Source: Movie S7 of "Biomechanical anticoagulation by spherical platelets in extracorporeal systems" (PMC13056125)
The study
The authors use colchicine to turn human platelets from their normal disc shape into spheres, and test how platelet shape and the way platelets move along a surface (sliding or rolling) relate to their activation and to clotting, in microfluidic chips, by atomic force microscopy, in simulations and in a dialysis circuit.

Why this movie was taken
It is the mixed condition of the chip test; other movies show blood with discoid or with spherical platelets. Treated and untreated platelets are mixed so that 50% are spherical, with the total platelet count unchanged. The H-shaped chip has two horizontal channels, one perfused with blood (4.5 µl/min, shear rate 600 per s, BSA-coated) and one with PBS buffer (1 µl/min, collagen-coated), joined by a narrow collagen-coated vertical channel that mimics a vessel wound. Single view, apparently transmitted light with no fluorescent marker visible; the brown fluid appears to be the blood. Printed clock from 0 to about 11 min 57 s (last field probably frames). Scale bar 100 µm.

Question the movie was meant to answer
What happens to blood flow through the vertical channel over time when half of the platelets are spherical?

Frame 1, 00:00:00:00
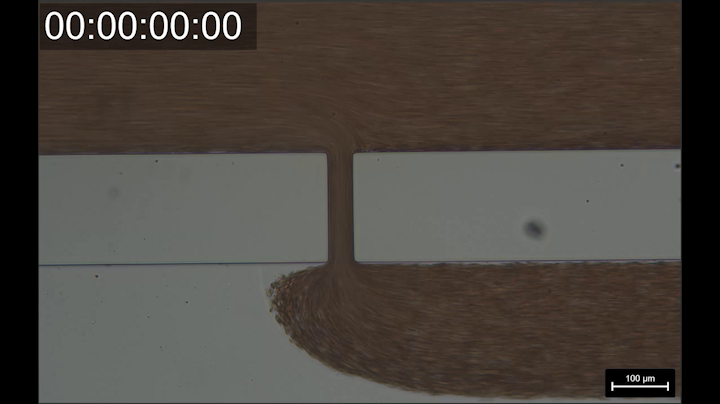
The blood is bleeding freely through an open model wound. Red cells, which supply the contrast, stream along the vessel channel, turn into the collagen-coated side channel and fan out into the buffer channel, where the PBS flow carries them downstream. Their blurred streaks show rapid motion, while individual cells stand out at the upstream edge of the plume, where outflowing blood meets oncoming buffer and probably slows. The bore is filled from wall to wall, with no visible thrombus narrowing it, although a thin first layer of platelets would not be resolved here.

In a real wound, platelets are pushed toward the wall by red cells, catch on collagen through von Willebrand factor and GPIb, then signal through GPVI and integrin α2β1. Activated platelets release ADP and thromboxane, recruit others through αIIbβ3 and fibrinogen, and support thrombin and fibrin formation until the plug seals the gap.

Colchicine depolymerises the microtubule ring that keeps resting platelets discoid. With half of them spherical and the total count unchanged, the test is whether the remaining discs can still build an occlusive plug, or whether the spheres, which may contact the wall differently, delay or weaken it. Loss of outflow would be the readout.

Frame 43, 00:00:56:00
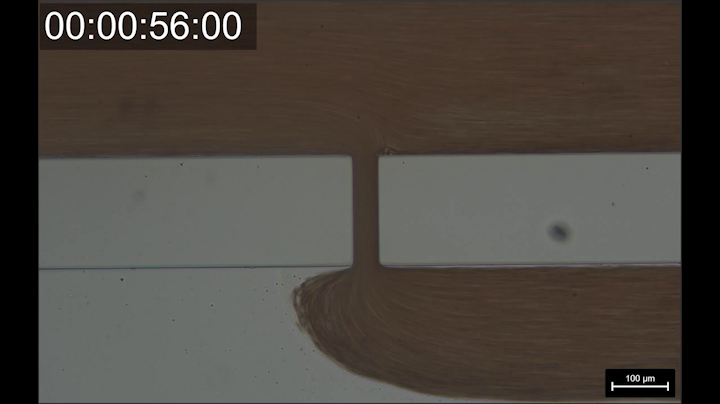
The wound is still bleeding freely, but the first cells have probably begun to stick to its surroundings. From about 5 to 19 s the red cells slowed and spread up to about 230 µm upstream into the buffer channel, where they could be seen one by one. At 20 s the buffer pushed them back, and by 28 s the streaks were long and smooth, so flow had sped up again. A pressure imbalance between the two streams explains this better than clotting, because the bore stayed filled to its walls.

The retreating blood left scattered particles, much smaller than red cells, on the collagen-coated floor, and those not covered again by the slowly returning plume still hold at 56 s despite the buffer flow. They are probably single platelets, held through GPVI and α2β1, although discs and spheres cannot be told apart here. A small rough deposit at the downstream lip of the wound entrance, faintly present from the start and clearer by 28 s, is perhaps a platelet aggregate catching red cells; it does not grow steadily. Neither deposit yet restricts outflow.

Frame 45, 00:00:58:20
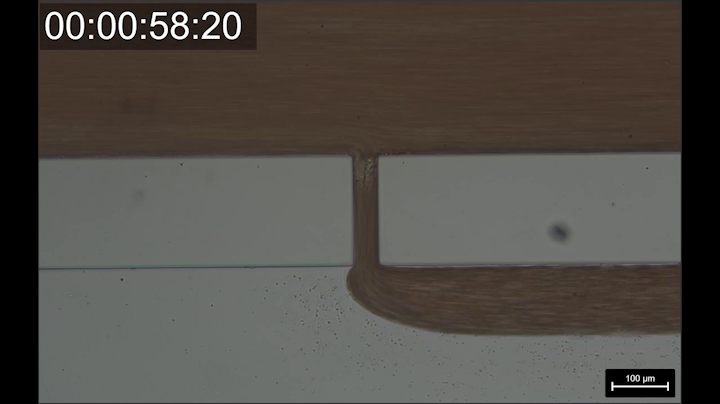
The wound has been partly plugged by a ready-made clump, not by a thrombus growing in its bore. A pale, rough aggregate about 50 µm across, absent at 56 s, appears along the wall of the blood channel about 350 µm upstream; little more than a second later a similar mass is lodged in the wound entrance. That is too fast for local recruitment, so it is probably the same clump, carried in and drawn into the wound by the outflow. It is probably platelets bound through αIIbβ3 and fibrinogen, perhaps with fibrin; its paleness suggests few red cells. Where it formed, and whether discs or spheres built it, cannot be told.

Bleeding drops at once: the plume shrinks to about half its width, its upstream bulge is pushed back, and its streaks shorten. Red cells still leak past, so the seal is incomplete. The retreating blood uncovers many more platelet-sized particles on the collagen floor, supporting earlier adhesion beneath the plume.

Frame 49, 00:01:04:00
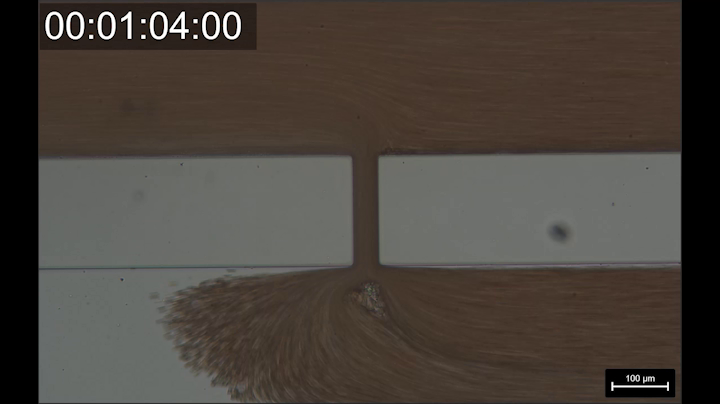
The plug has failed and the wound is bleeding freely again, because the clump's hold on the collagen-coated wall was weaker than the pressure driving blood through the gap. The clump at first barely moved, then slid about 35 µm down the bore while leakage rose slightly. In under two seconds it passed through the rest and came out largely in one piece. Its internal bonds, probably αIIbβ3-fibrinogen, therefore outlasted its wall contacts. A clump that arrives ready-made has had little time to build firm integrin or fibrin anchorage. Whether the spherical platelets weakened it cannot be judged.

Red cells now fill the bore and surge far upstream into the buffer channel, probably driven by pressure stored behind the plug. The clump stays sharp just beyond the outlet while blood streams around it, so it is slowed or has perhaps caught on the collagen floor. The small deposit at the downstream lip remains, without restricting outflow.

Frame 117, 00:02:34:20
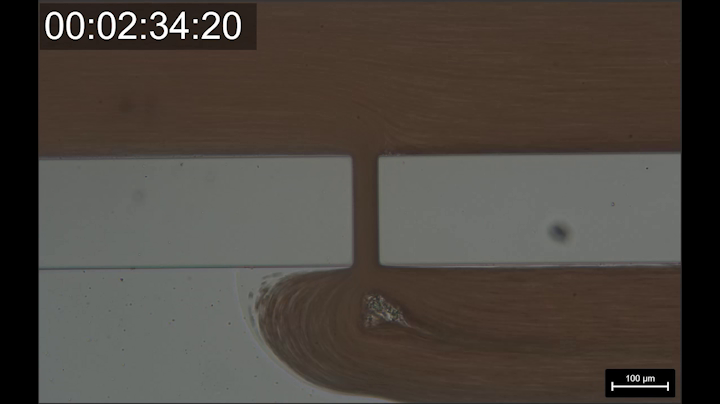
The wound stays open and keeps bleeding, but the expelled clump has now attached just outside the outlet. It moved about 30 µm further in little more than a second, stopped by 1 min 5 s, and then held its place for about 90 s with red cells streaming around it, which settles the earlier doubt about whether it was merely slowed. Platelets on its underside have probably bound the collagen floor through GPVI and α2β1. The same clump failed in the bore, perhaps because there it bore the full pressure across the gap, whereas here blood can pass around it. Its tapered downstream tail fits shaping by flow, and it shows no clear growth, so any recruitment is slow.

The upstream surge carried red cells past the edge of the view from 1 min 5 s to 1 min 7 s, then collapsed by 1 min 9 s. So brief a pulse supports release of pressure stored behind the plug. The plume then changes little, creeping about 20 µm upstream. The bore remains filled, and the deposit at the entrance lip has not grown. A faint line ahead of the red cells is probably the plasma-buffer boundary. Platelet-sized particles persist on the uncovered collagen, so adhesion continues without a seal.

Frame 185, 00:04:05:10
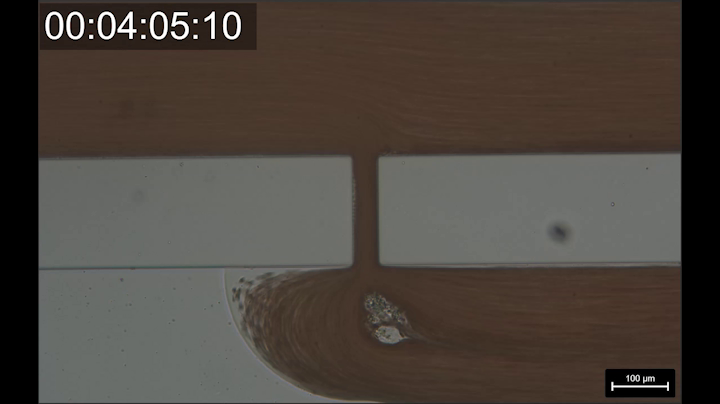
The wound still bleeds freely, but the clump outside it has gained a second mass and the bore now shows its first deposit. Between 2 min 43 s and 2 min 44 s a pale, smooth piece about 50 µm long appeared on the side of the clump facing away from the outlet, then stayed put with little change. A change within about a second suggests capture of another ready-made aggregate by activated αIIbβ3 rather than recruitment of single platelets, although part of the old clump may have unfolded. Its clarity suggests platelets or fibrin with few trapped red cells.

From about 2 min 41 s to 2 min 48 s, blood poorer in red cells ran along the vessel wall upstream of the wound and into the outer, upstream part of the plume, perhaps carrying the aggregate. Its path shows that the vessel's wall layer, where platelets usually concentrate, feeds that side of the outflow.

From about 3 min 56 s a thin beaded row, roughly 80 µm long by 4 min 5 s, lines the bore's upstream-side wall. It is probably platelets or small aggregates on collagen, but it is too recent to show whether it will hold. The plume has crept about 20 to 30 µm upstream, so outflow is not visibly reduced.

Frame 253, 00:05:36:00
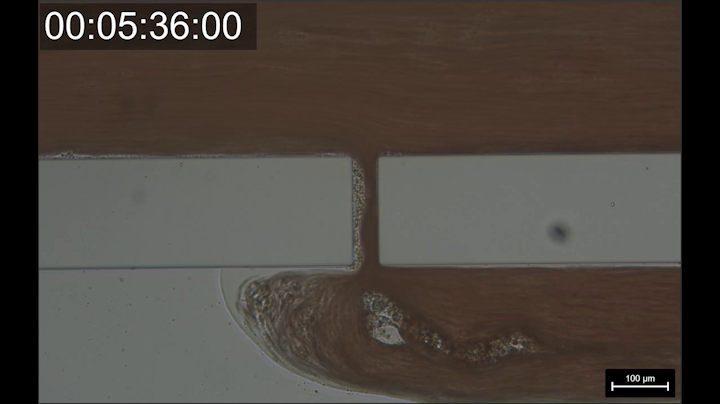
The wound is now building its own plug: the thin row on the bore's upstream-side wall held and grew steadily into a granular thrombus. It spans most of the bore's length and covers nearly half its width at the thickest point, though thickening slowed in the last 15 s. Gradual growth fits recruitment of platelets one by one or in small clusters through ADP, thromboxane and αIIbβ3, unlike the earlier ready-made clump.

The opposite wall stays almost bare, probably because the turning blood feeds the platelet-rich layer from the vessel wall into the upstream side. Those same streamlines would feed the plume's upstream end, where pale, rough material now lies among slower red cells, perhaps platelet aggregates or fibrin. New aggregates also settle in a chain downstream of the old clump and along the BSA-coated vessel wall, so activation is no longer confined to collagen.

Bleeding continues through the remaining gap, with the plume only slightly narrower on its far side. Whether spheres joined the growth cannot be told.

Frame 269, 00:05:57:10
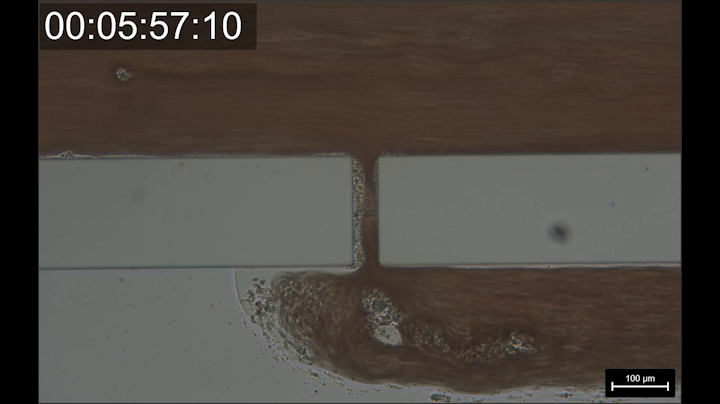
The wound is closing from both sides, and bleeding has begun to fall. The thrombus on the upstream-side wall has thickened little, but from about 5 min 41 s a second granular deposit grew on the opposite wall, in the half of the bore nearest the vessel. By 5 min 57 s faint pale material reaches across the remaining stream near mid-bore, perhaps the start of a bridge. Narrowing raises shear in the gap, which in other systems favours platelet capture through von Willebrand factor and GPIb; that may be helping here.

Outflow now resists the buffer less well, but the loss is uneven: the densely packed red cells retreat upstream and the plume's far edge draws inward until about 5 min 53 s, then both partly recover by 5 min 57 s. A partly blocked gap that yields or lets a loose piece through could do this, as could a small pressure change. Clumps and loose cells remain at the retreating edge, so the pale material there was probably at least partly platelet aggregate rather than only slowed red cells.

Another aggregate, about 25 µm across, appeared in the vessel channel by 5 min 53 s and held still against the flow. It has therefore attached to a BSA-coated surface.

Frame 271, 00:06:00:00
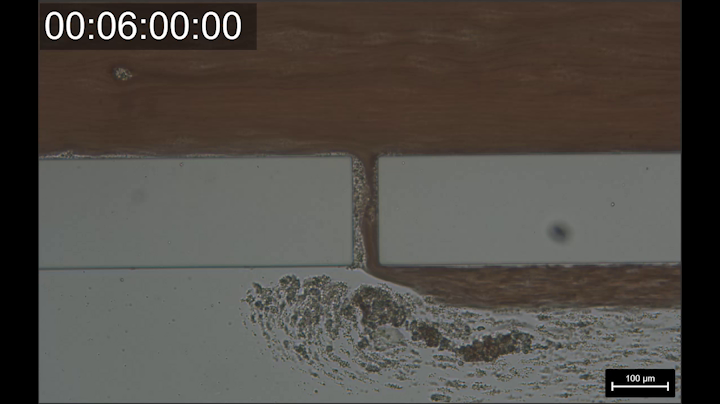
Bleeding has fallen sharply but not stopped: in just over a second the outflow shrank to about a third of its width, then held there as a thin stream along the downstream wall. The wall thrombi changed too little for steady growth alone to explain such a drop. The granular material near mid-bore probably tightened the bottleneck, perhaps by catching a small aggregate, and in so narrow a gap slight narrowing raises resistance steeply. A pressure shift toward the buffer could add to it. A continuous, winding red-cell stream still passes, so no complete bridge has formed.

The retreating blood uncovers a broad fan of aggregates and cells on the collagen floor, arranged along the old streamlines and resisting the buffer. This confirms the upstream material as adherent deposit. Loose red cells trailing from the clump chain wash away by 6 min, but its cores stay dark, so these aggregates hold trapped red cells, perhaps within fibrin. The original clump is thus less purely platelet than its paleness suggested.

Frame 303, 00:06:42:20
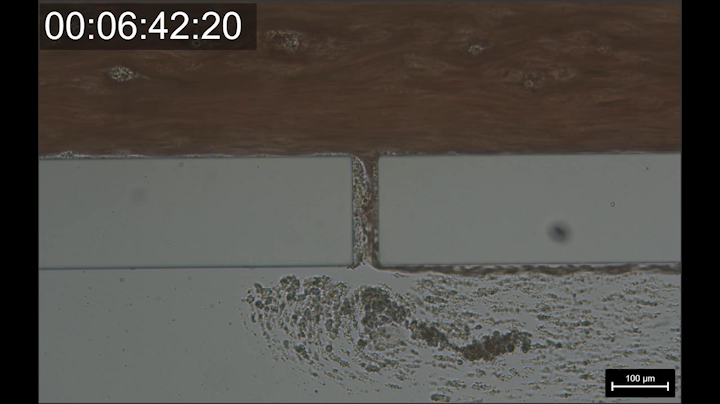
The wound is close to sealed, now by a run of smaller steps rather than one collapse. The red-cell stream leaving it thins from about 80 µm to little over 10 µm: it drops to 60 µm just after 6 min and to 40 µm by 6 min 7 s, then declines more gently and levels off after about 6 min 28 s. Fluid beside a wall moves slowly, so blood loss has probably fallen even more than the width suggests. Steps followed by slow decline fit small aggregates and red cells lodging in the bottleneck one after another while platelets fill the gaps. Because the stream never recovers, a passing pressure shift is less likely as the main cause.

Red cells now collect at the mid-bore narrowing. Beyond it, a patchy red-cell thread escapes along the downstream wall, separated from the granular deposit on the opposite wall by a pale zone holding isolated red cells. That zone may be loose thrombus or simply cell-poor fluid, so how far the plug extends is uncertain. Fibrin may be tightening it, but cannot be seen.

In the vessel channel, the attached aggregate has grown to about 40 µm, and others, visible by 6 min 28 s, hold their places against the flow. Platelet activation is therefore spreading upstream and across from the wound on BSA-coated surfaces, even as bleeding fades.

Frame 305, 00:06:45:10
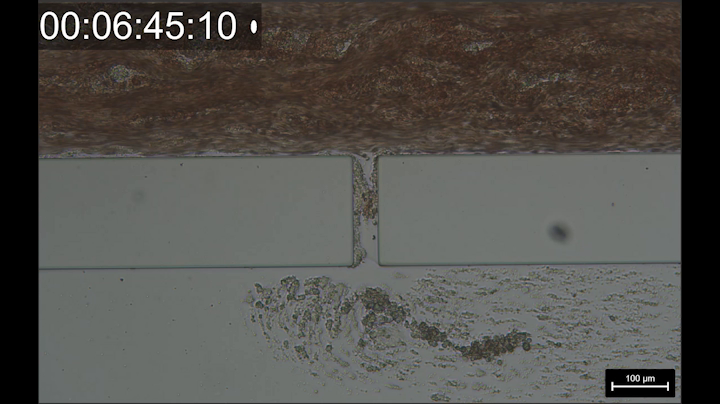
The wound is now almost sealed: the continuous red-cell thread is gone, and only single red cells slip past the plug. How fast this happened cannot be read, because the recording changes abruptly at 6 min 44 s: the focal plane, the clock's layout and the vessel blood all change in one step, so this is probably a join with an unknown interval behind it.

A compact red-cell-rich clump spans the bore near its middle, attached to the thrombus on the upstream-side wall. Near the outlet, only a thin wall layer and a deposit at the upstream lip remain, with clear fluid beside them. By 6 min 45 s one red cell is already partway to the outlet and another is emerging from the clump, so the plug leaks forward. The clear pocket on the vessel side therefore probably holds plasma that passes the clump more easily than red cells do, or was left as the cells packed into it.

In the vessel channel, the earlier aggregates keep their places, but the blood between them has changed from smooth streaks to separately visible red cells. Most of it has probably slowed, and some cells may be held; an obstruction or a pump change could explain this, and either would lower the pressure on the plug. Outside, the adherent fan and clump chain stay anchored in the same arrangement; their paler look comes with the new focus, not from loss of cells.

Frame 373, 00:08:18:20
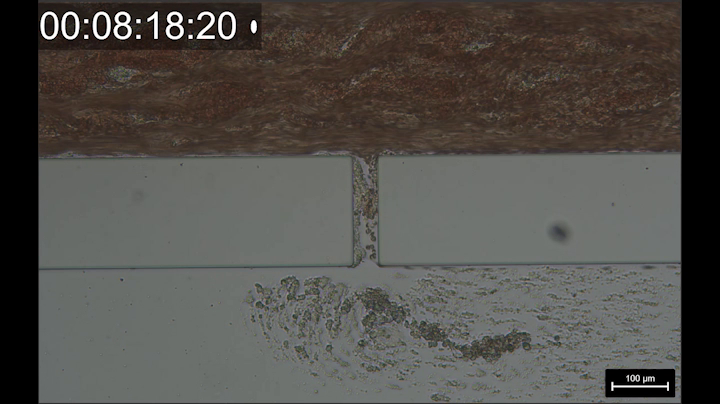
The plug is holding, but it is porous, and the trickle of red cells through it has grown. The red-cell-rich clump stays at mid-bore for over 90 s. The first cells to pass it drift toward the outlet at roughly 10 µm per second and are gone by 6 min 51 s. One to a few follow at intervals until about 7 min 45 s, then denser bursts, and from about 8 min 5 s a nearly continuous loose column along the downstream-wall side. Red cells also enter the clear pocket on the vessel side over the same period, so more cells are reaching the pores. Either the pores have opened slightly or the pressure across them has risen; the intact clump favours a small change. No plume forms outside, and the adherent fan and clump chain hardly change, so blood loss stays small.

In the vessel channel, patches of sharply visible red cells persist and enlarge in place while streaks bend around them. Aggregates, perhaps with fibrin, are probably trapping red cells and leaving flowing lanes between, so part of the vessel is being blocked rather than merely slowed. Closer to the BSA-coated wall, a little over 300 µm upstream of the wound, another small aggregate has settled by about 8 min 5 s and holds against the flow. This upstream clotting may itself limit the pressure on the plug.

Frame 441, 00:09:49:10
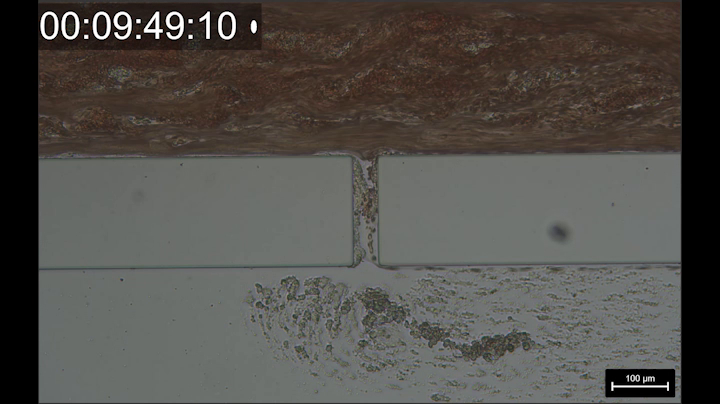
The plug still holds the wound nearly shut, but its slow leak has not sealed. The red-cell-rich clump keeps its place at mid-bore, while the cells between it and the outlet change from one view to the next. The column is densest around 9 min 10 s and a thinner file by 9 min 49 s. Cells at the mouth bend around the outlet corner and are drawn out along the buffer channel's downstream wall, so each one is replaced as it leaves rather than piling up. The clear fluid around them suggests that plasma passes more easily than red cells. Fibrin tightening, if present, is too slow to close these pores.

Outside, the fan and clump chain hardly change. The leaking cells hug the wall and miss them, so they receive little new supply.

In the vessel channel, the brightest aggregate and the small one near the wall upstream of the wound stay anchored, and the small one has become more distinct. Neighbouring red-cell patches shift and reshape, so this clotting is still being remodelled by flow. Blood still streaks past the entrance, so upstream clotting has not isolated the plug.

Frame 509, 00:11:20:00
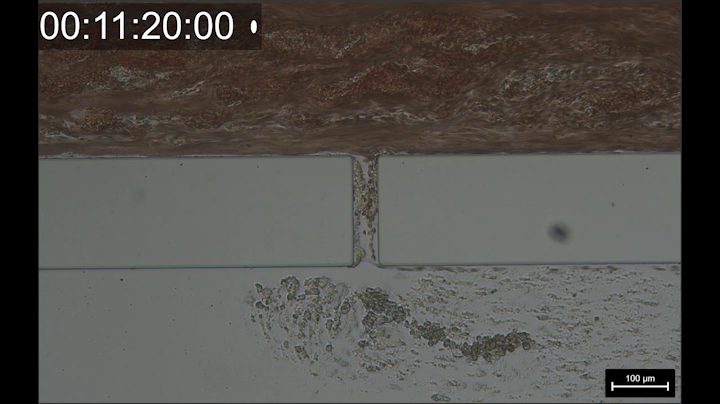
The plug keeps nearly all bleeding back, but its leak continues and fluctuates. The red-cell-rich clump stays fixed at mid-bore, while the cells beyond it thin to a few between about 10 min 43 s and 11 min, then return as a fuller file by 11 min 20 s, without piling up. The leak can thus falter and recover while the clump stays put, as if cells briefly lodge in its pores and are then pushed through, although fewer cells arriving would look the same. Red cells continue to leave along the buffer channel's downstream wall. The pores have neither sealed nor clearly widened. Few fresh platelets probably reach them at so low a flow, and any fibrin is not closing them. Identical views recur between about 10 min 24 s and 10 min 38 s, so short changes there cannot be timed.

In the vessel channel, the bright aggregate and its neighbours hold their places while blood streams between them, so they are firmly attached. Downstream of the wound, a patch of distinct red cells sharpens and spreads until about 11 min, then changes little, suggesting trapping that has levelled off.

The mixed platelets can thus stem bleeding here, but the spheres' contribution remains unresolved.

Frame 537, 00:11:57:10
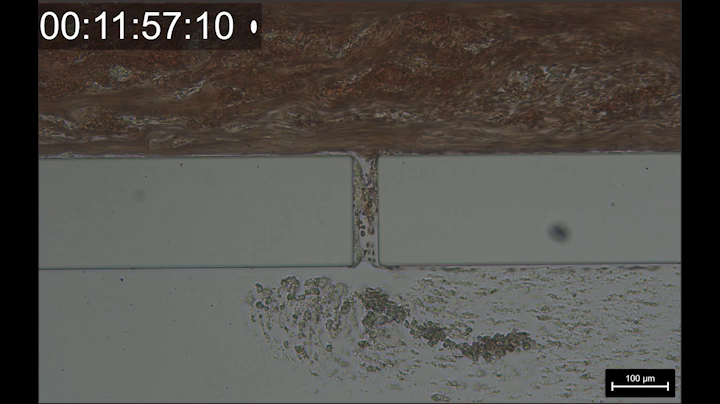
The mixed-platelet plug ends the recording still holding, having stopped nearly all bleeding for just over five minutes by the printed clock without becoming watertight. The red-cell-rich clump remains at mid-bore. Beyond it, red cells still file out along the downstream-wall side, and no plume reforms. A few now stay put against the deposit on the opposite wall of the outlet half, held from about 11 min 35 s while others pass them. The plug is therefore still catching red cells, but too few to close the leak. One view recurs several times between about 11 min 24 s and 11 min 45 s and the last view is held, so the final stretch contains less new observation than its length suggests.

The fan and clump chain outside stay anchored. In the vessel channel, the attached aggregates, including the small one near the BSA-coated wall a little over 300 µm upstream, keep their places while blood streaks past, with no clear new growth. Clotting there has persisted but not isolated the wound.

With half the platelets spherical, then, outflow persisted for about six minutes before falling to a trace. Because vessel-side clotting may have lowered the driving pressure, plug strength remains untested, and comparison with the other conditions is needed to judge the spheres' effect.

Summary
Blood leaves the vessel channel through a collagen-coated gap. In such wounds platelets are known to catch on collagen through von Willebrand factor, GPIb and GPVI, then recruit others through αIIbβ3. Here the gap bled freely at first. A ready-made clump, probably platelets, lodged in the entrance at about 58 s and roughly halved the width of the outflow. It was expelled by 1 min 4 s and anchored just outside. A wall thrombus was visible in the bore from about 3 min 56 s and grew gradually along the upstream-side wall. From about 5 min 41 s a second deposit grew opposite it. Outflow then collapsed in steps: to about a third of its width by 6 min, and to a thread little over 10 µm wide by 6 min 42 s. The recording is probably joined at 6 min 44 s. After that, a red-cell-rich clump held at mid-bore to the end, leaking red cells a few at a time, more from about 8 min 5 s. Meanwhile aggregates and red-cell patches built up in the vessel channel, perhaps lowering the driving pressure.

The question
With half the platelets spherical, flow through the vertical channel continued for about six minutes, apart from a partial, failed block at 58 s to 1 min 4 s. It then fell to a thin thread within 45 s, and to a trace that did not recover by 11 min 57 s. The movie answers this clearly up to 6 min 42 s; later clock times are less secure, because of the join and repeated views. Frames at 0 and 2 min 34 s show open flow, 5 min 57 s the narrowed bore, 6 min 42 s the last thread, and 8 min 18 s and 11 min 57 s near-complete arrest. It answers only partly whether the plug caused the arrest. Most of the fall came while vessel blood still streaked past, which favours the plug, but the final loss of the thread falls at the join and vessel flow also changed there. In the paper's other movies, outflow with discoid platelets collapses at about 4 min 15 s to 4 min 45 s on their printed clock, and with spherical platelets blood still streams through after 15 min. The mixed chip is thus closer to the discoid one but slower, from one example of each with differing views. Shape cannot be separated from drug effect here: the two forms are indistinguishable, and colchicine itself reduces platelet aggregation to collagen (PMC8184800).

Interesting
1. The same clump slipped through the bore yet stayed anchored outside for over ten minutes. Plug failure may reflect pressure load and contact time more than internal cohesion. Confidence is moderate. Test: record pressure across the gap, and block αIIbβ3 or fibrin formation.

2. Aggregates attached and red cells collected in the BSA-coated vessel channel, including upstream of the wound (clear by 5 min 36 s). Patches also form there with discoid platelets, so spheres are not required. Activation may not need collagen contact, perhaps because of ADP, thrombin or incomplete coating. I am confident of the attachment, not of its cause. Test: perfuse a chip without a wound, with labelled fibrin and platelets, with and without apyrase or a thrombin inhibitor.

3. The plug leaked red cells for minutes without sealing. The discoid movie also ends with red cells slipping through a mid-bore plug, so poor packing by spheres is not needed to explain it; the pores may persist because fresh platelets barely arrive. Confidence is high for the leak, low for the cause. Test: label discs and spheres differently, image the plug confocally, and restore the driving pressure.

